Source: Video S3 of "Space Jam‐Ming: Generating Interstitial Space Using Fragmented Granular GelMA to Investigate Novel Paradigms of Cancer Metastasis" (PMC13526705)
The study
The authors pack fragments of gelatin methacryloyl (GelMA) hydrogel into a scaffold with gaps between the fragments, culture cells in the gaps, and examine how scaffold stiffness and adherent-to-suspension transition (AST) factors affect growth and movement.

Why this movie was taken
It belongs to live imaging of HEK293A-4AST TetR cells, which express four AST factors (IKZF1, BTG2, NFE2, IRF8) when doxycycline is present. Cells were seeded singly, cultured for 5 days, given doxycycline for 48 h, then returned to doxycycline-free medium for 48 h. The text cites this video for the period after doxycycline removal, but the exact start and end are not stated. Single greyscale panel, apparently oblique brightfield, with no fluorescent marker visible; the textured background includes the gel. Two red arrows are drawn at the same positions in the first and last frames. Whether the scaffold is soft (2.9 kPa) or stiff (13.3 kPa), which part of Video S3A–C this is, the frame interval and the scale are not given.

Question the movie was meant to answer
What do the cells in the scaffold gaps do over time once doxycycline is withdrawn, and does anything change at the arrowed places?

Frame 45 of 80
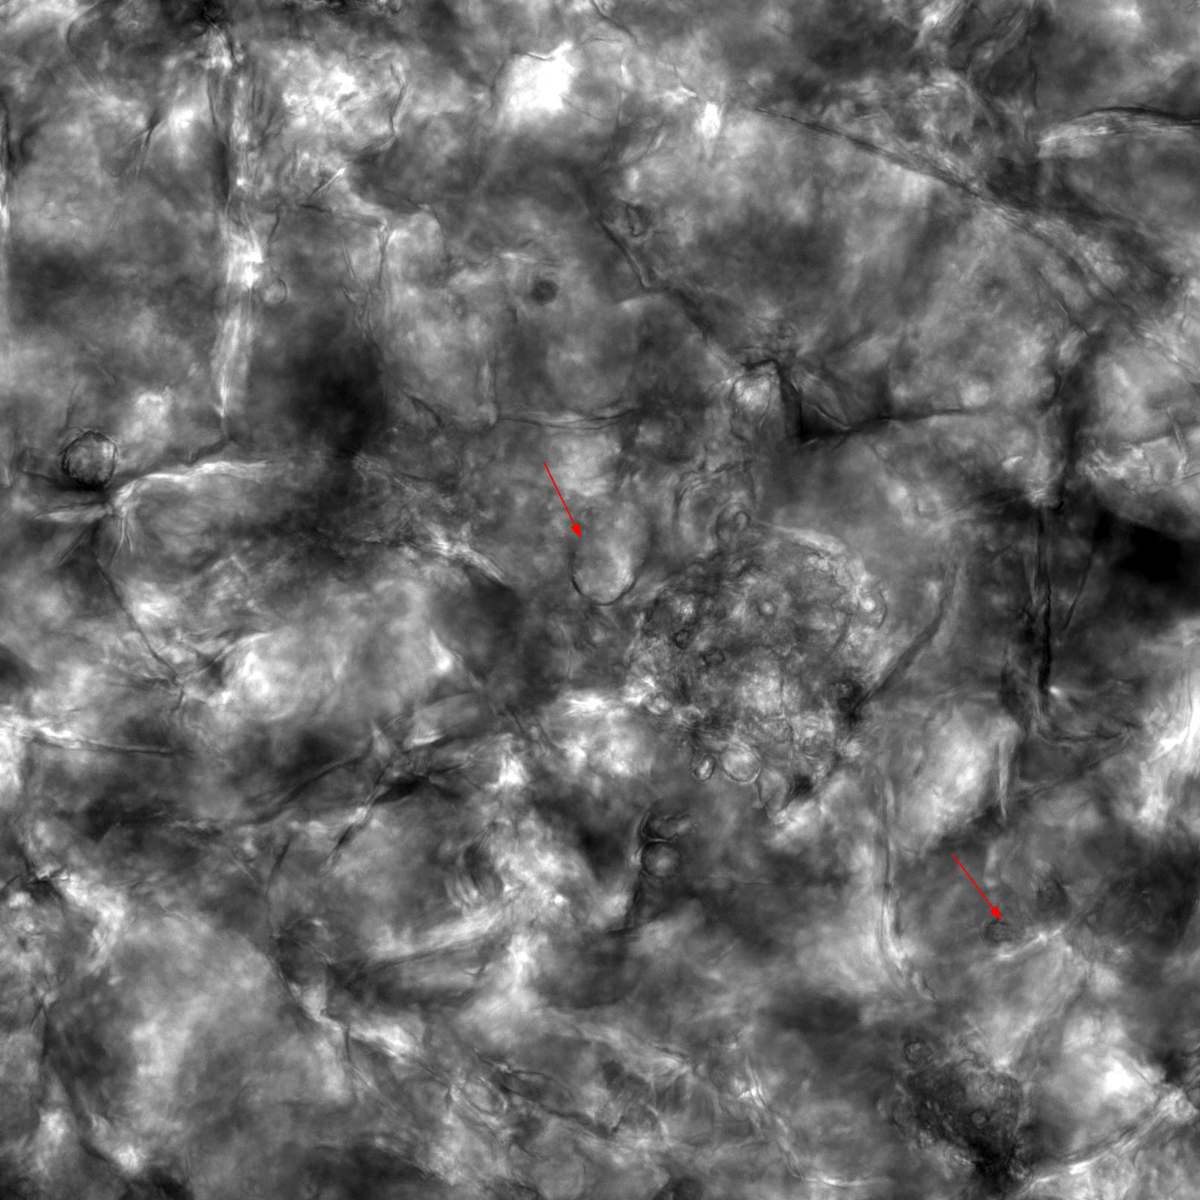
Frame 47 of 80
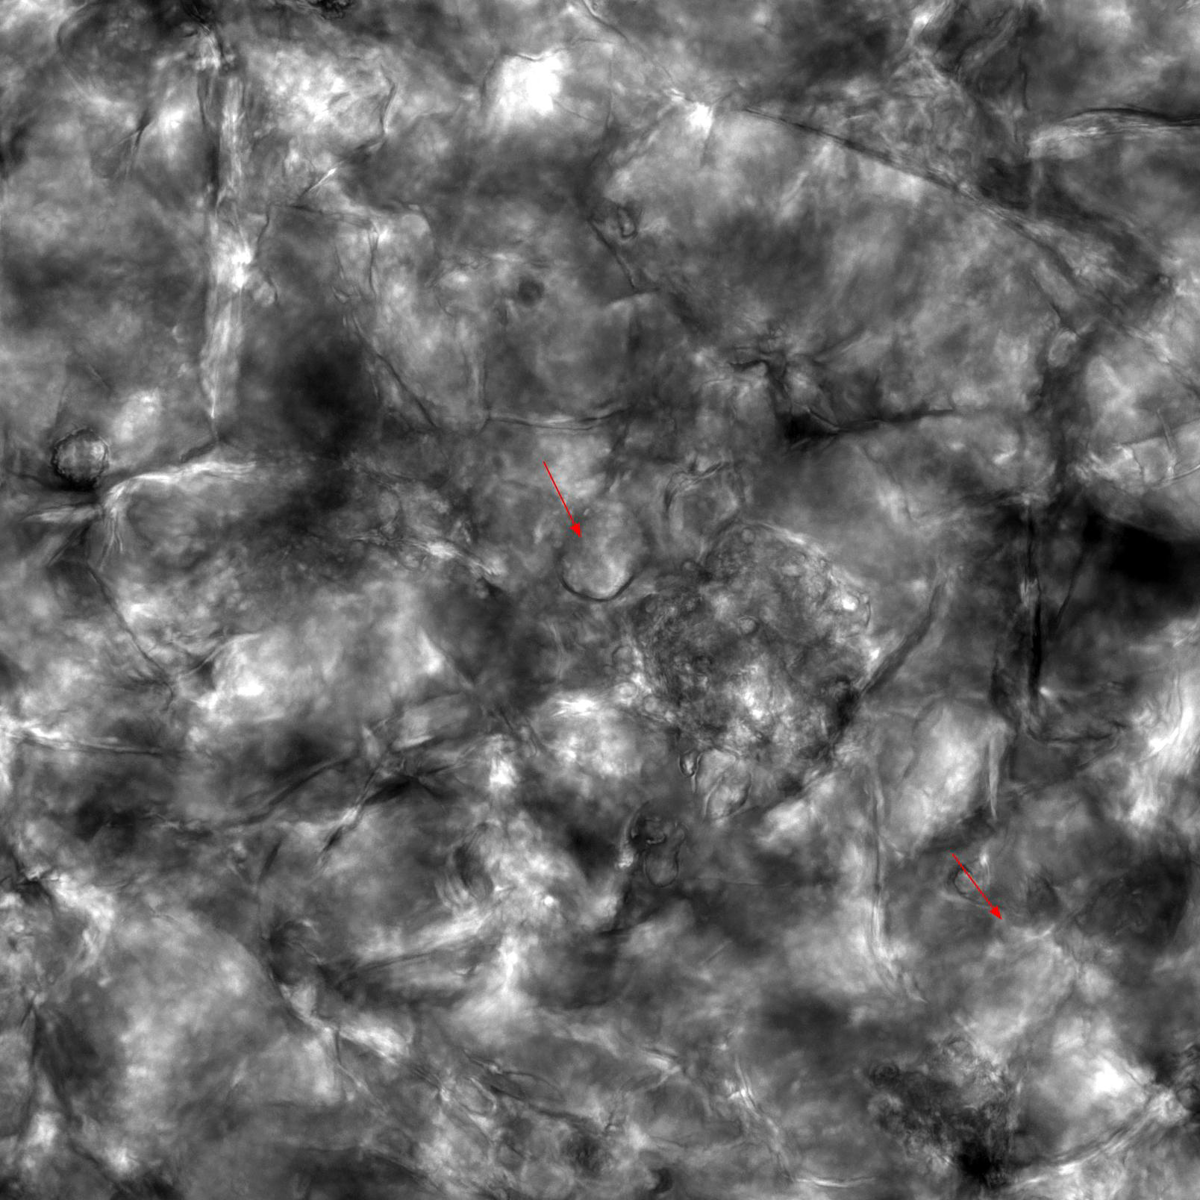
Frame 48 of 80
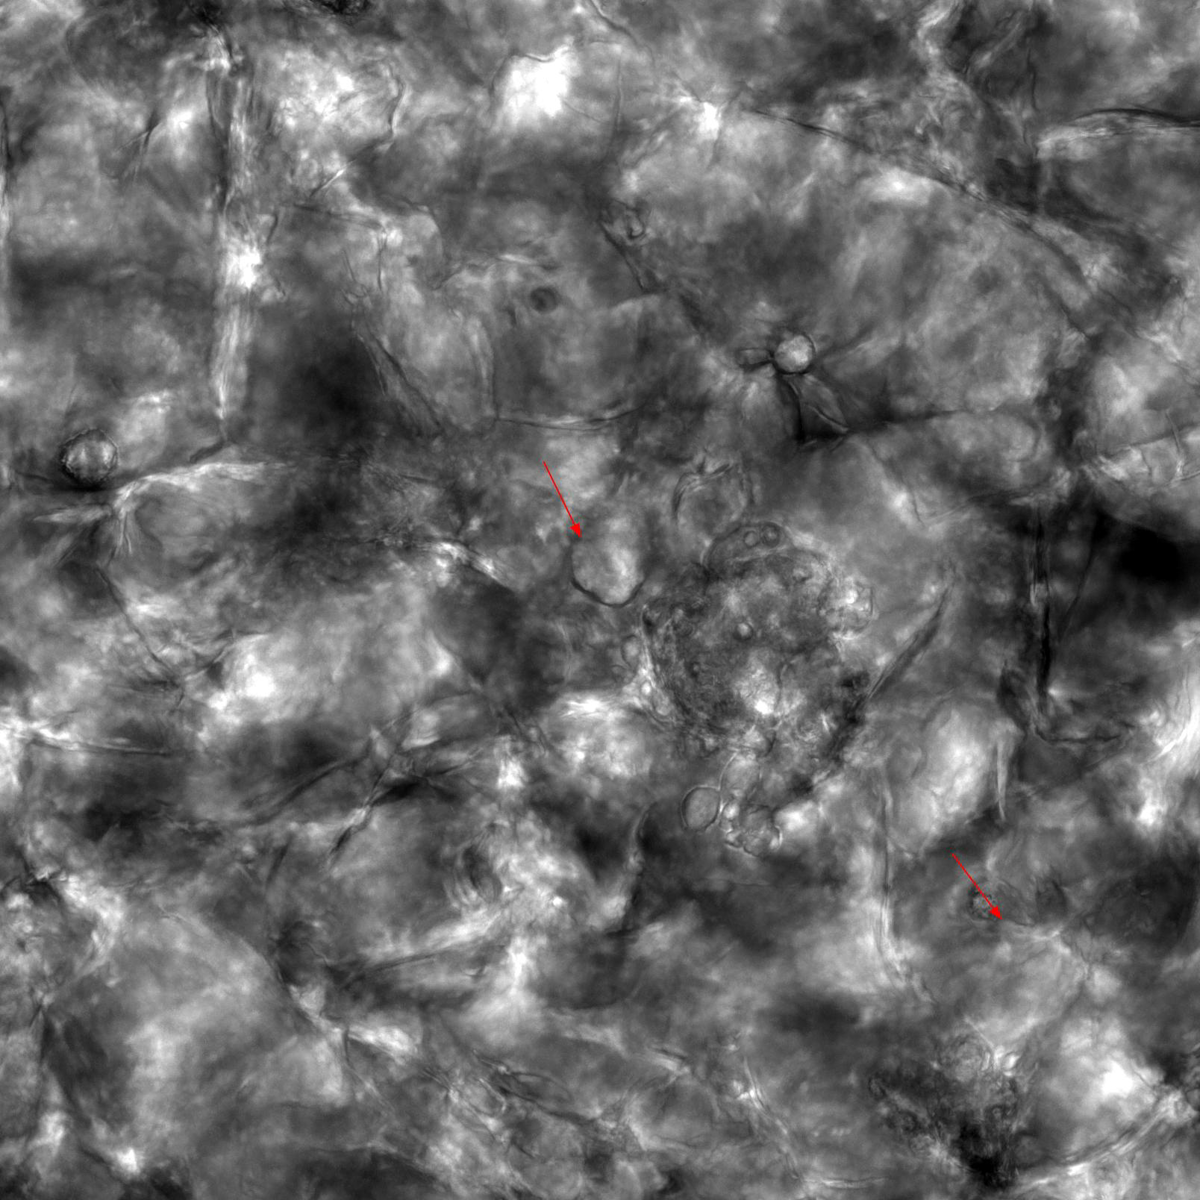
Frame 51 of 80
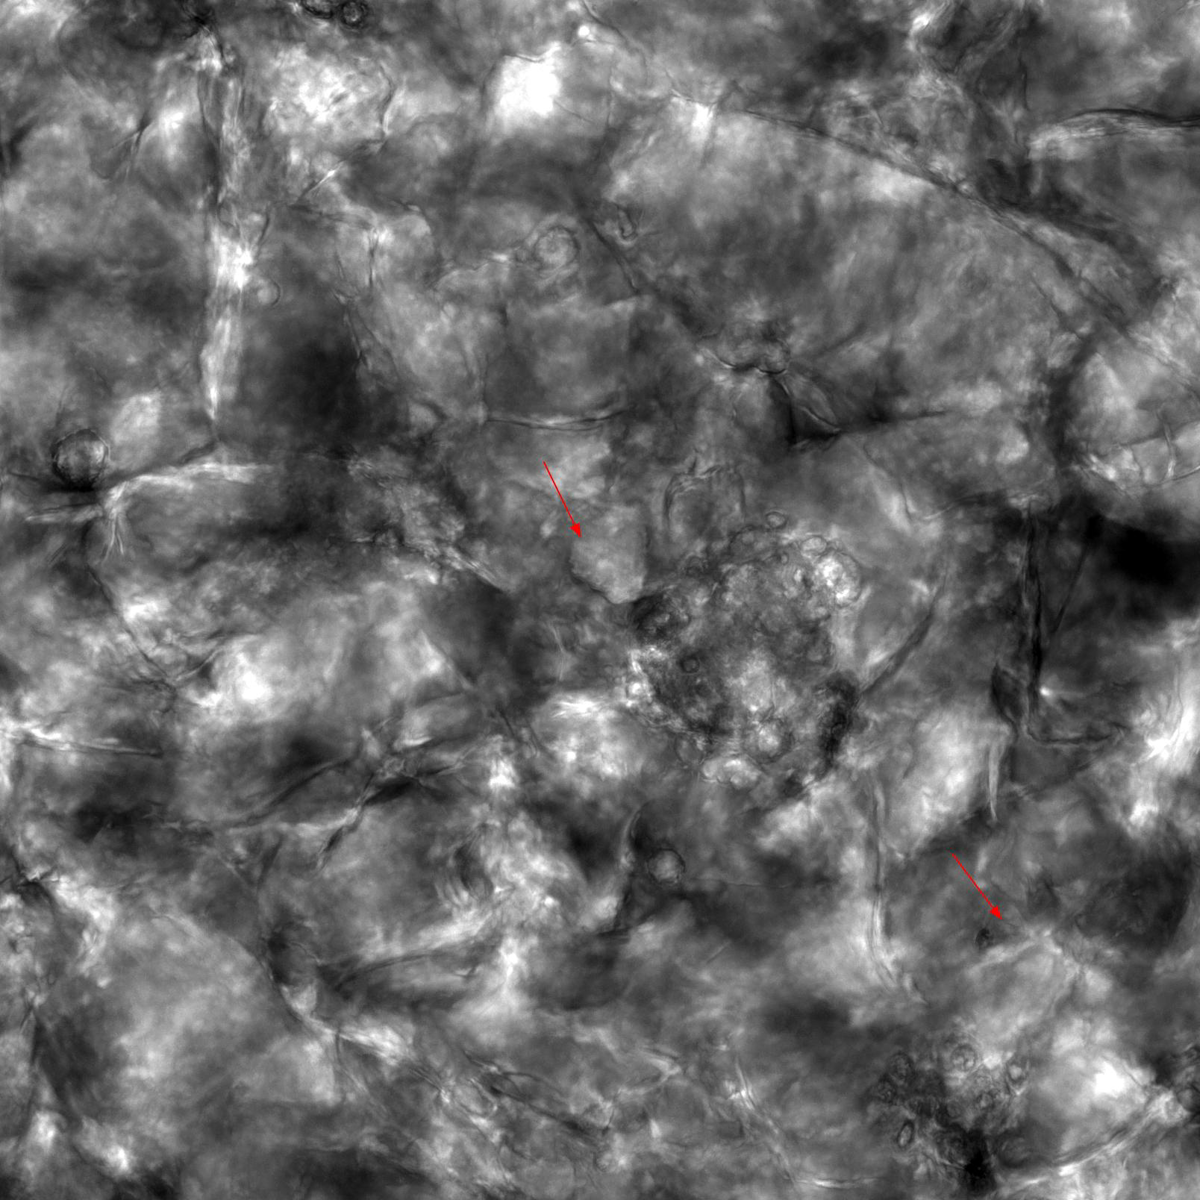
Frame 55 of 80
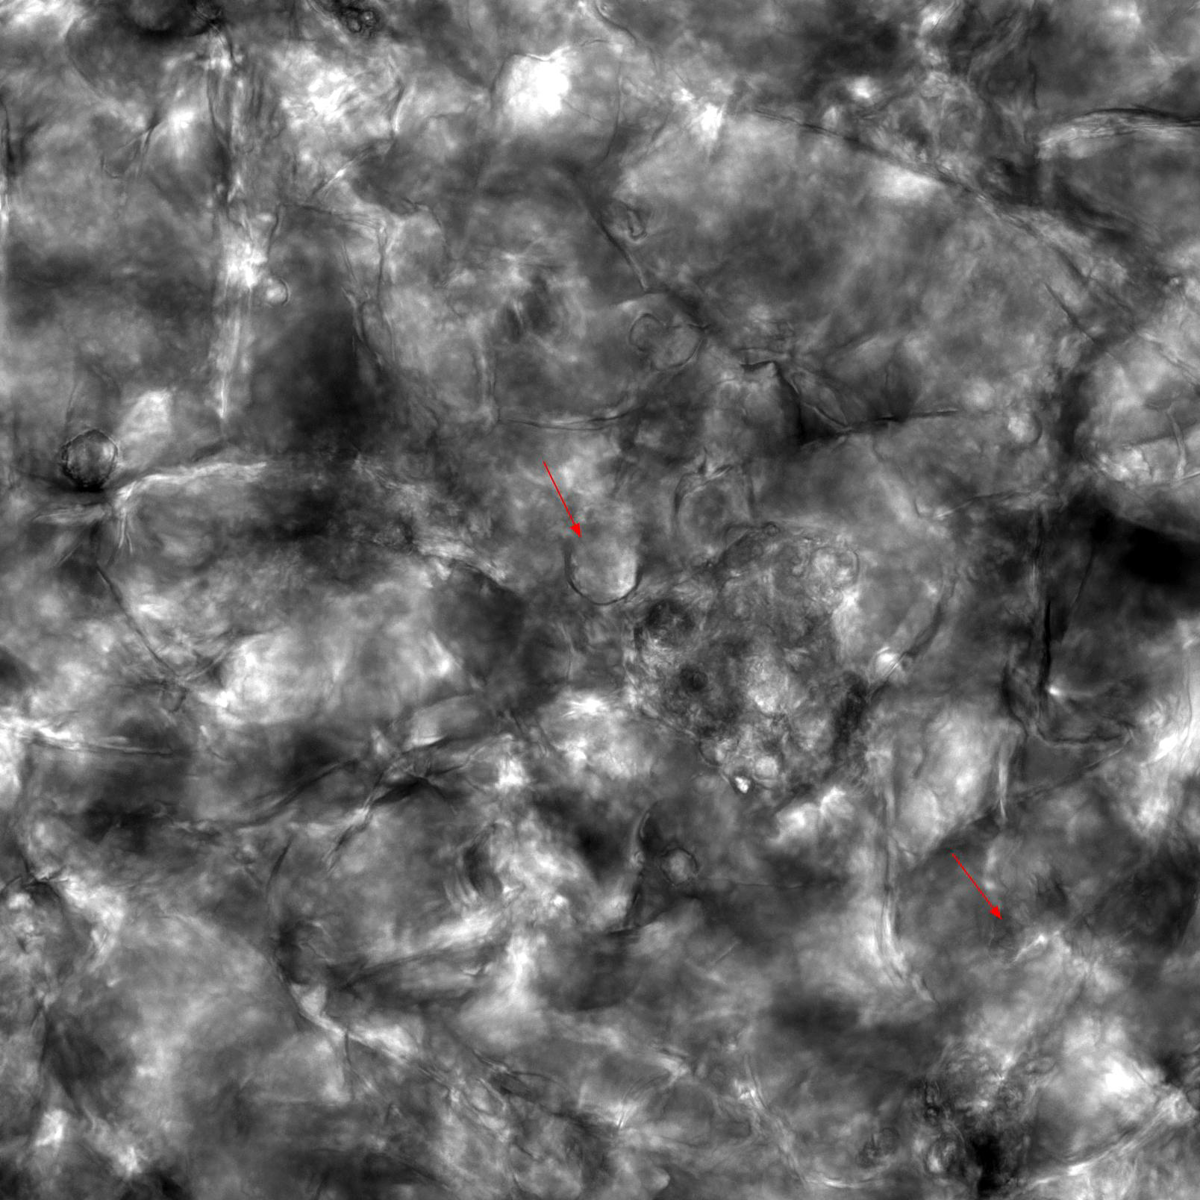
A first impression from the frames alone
A loose cell changes shape to pass a gel corner, bulges sideways into the next gap, then re-rounds. Seen: a round body at the junction becomes a two-lobed, bent body and then an oval about two and a half cell diameters along the seam within three frames, while the gel corner stays put. It then bulges sideways and rounds up again. Established: low-adhesion, contractile cells in confinement can move by shape change without spreading. Inference: this is whole-cell amoeboid-like passage by a HEK293A-derived line, which is normally epithelial-like and adherent. If so, transient AST induction may leave a motility mode that outlasts the inducer. Passive squeezing by flow or by growing neighbours remains possible.

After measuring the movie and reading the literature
A loose cell reshapes around a gel corner
One detached kidney-derived cell body (or a freshly divided pair) slips round a fixed gel corner by changing shape, enters a side space, returns and rounds up, but this single case cannot show whether it crawls actively or whether the behaviour is left over from the drug-induced loose state.

Cause and history could not be tested here: there is no inhibitor, bead, nuclear or actin channel, clock, or never-induced single cell. What follows is one event in one body.

That event is real in the pixels. After correcting whole-field jitter, the gel landmarks stay within 0.2 px while the body moves. At frames 48-49 it is a disc about 42 px across, just above the corner. It lengthens at 50, drapes over the corner as a bent, two-lobed shape at 51, and is an oval two diameters farther along at 52. It then occupies a pocket, moves into the space to the left at 55-56, where its outline is 90 px long, and is back in the pocket as a small round profile at 57.

Such sequences can be assembled by eye from different bodies drifting into focus, so I compared fixed boxes with their earlier appearance. The disturbance passes corner, mid-seam, pocket, left gap and pocket again, with the pocket largely clearing while the left gap is occupied. That favours one moving unit. Against it, there is no clear outline at 47, the corner box recovers incompletely, and projected area varies twofold. The first reader's description holds with two changes: the advance is nearer two than two and a half diameters, and the bulge is a whole-body excursion that reverses.

The drive is inferred. A round body at the left of the field stays put through the event, and one near the lower arrow moves in another direction, so uniform flow is unlikely; local flow is not excluded. Division is a serious rival: rounding, elongation, two lobes, doubled area and two lobes again at 76-80.

Generality is weak. Of three other isolated bodies followed, one is merely tapered for two frames next to the drawn arrow, one is pointed for a single frame, and one does not change. None of three other movies shows a resolved repeat, at low resolution.

The paper reports dissemination, re-aggregation and nuclear tracks, and suggests its gaps confine too weakly for amoeboid movement; its figures were not available to view. AST rounding and its reversal are known for this line, and adhesion-independent shape-change movement is established in hydrogel channels and considered accessible to most cells. What remains is a single new case of a known kind. The authors' H2B-GFP stacks at these frames would show whether there is one nucleus or two, and whether it deforms at the corner.

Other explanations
1. Division during the passage, 0.3 (can coexist with movement). FOR: bright rounding at 48-49, elongation at 50, two lobes at 51 and 53-55, area about doubled at 56, two lobes at 76-80. AGAINST: no unambiguous septum at 56; one round profile of original size at 57; two equal daughters of constant volume should give only about 1.26 times the area (geometry). A daughter hidden above or below is possible.
2. Different bodies entering focus, 0.15. FOR: no outline at 47, twofold area change, incomplete corner recovery, other bodies nearby at 40-45, thick sample. AGAINST: serial handover with clearing of the previous box.
3. Passive carriage by flow, 0.1. FOR: loose body, unknown interval, media changed every 2 days. AGAINST: still body at left, different direction of the lower-right body, out-and-back path. Local slow flow is not excluded; the left body may be attached.
4. Pushing by neighbours, 0.1. FOR: bodies below the corner at 40-45. AGAINST: none seen in contact at 50-57.
5. Stage-shift artefact, under 0.03: gel within 0.2 px.

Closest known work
Nearest opened: PMC12019219 (keyword passages). Non-adherent Walker cells move by blebs in agarose channels without focal adhesions, and it states that confinement can trigger this in practically any cell type. Same: adhesion-light shape-change movement between hydrogel walls. Differs: line, defined channels, many cells, myosin and adhesion evidence.
PMC4328143 (opened, keyword passages): confinement or contractility triggers reversible amoeboid switching in zebrafish progenitors. Differs in cell type and has molecular evidence.
PMC10061822 (opened, keyword passages): same HEK293A-4AST TetR line; AST causes rounding and detachment, reversible on doxycycline withdrawal; the searched words returned nothing on amoeboid or bleb movement.
PMC5354266 (opened, keyword passages): epithelial-to-amoeboid transition in liver cancer cells.
PMC13526705 (opened): the source; dissemination and nuclear tracks only, in what was read.
PMC8743577, PMC11338266 (search openings only): cells in hydrogel channels.
Left as new: one example of such a passage in this HEK293A-derived AST line within granular GelMA. No HEK293 amoeboid passage was found by searches 19, 25 and 36, which is a limited search.

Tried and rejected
Gel or stage motion: rejected. Repeated frames in the window: none; only frame 1 to 2 is a gross change of view. Uniform flow: disfavoured by the still and differently moving bodies; the earlier activity map was a weak test, since the seam trace itself only rises from about 5 to 7. A bottom region was tried as a third flow reference but churns throughout (r 0.45-0.90) and is uninformative. A second example in the same movie: not established; the lower-right body's tapered outline overlaps the drawn arrow and it is lost after about 49. Repeats in S1, S2, S4: none resolved. Conversion to micrometres per hour dropped: scale and interval not given.

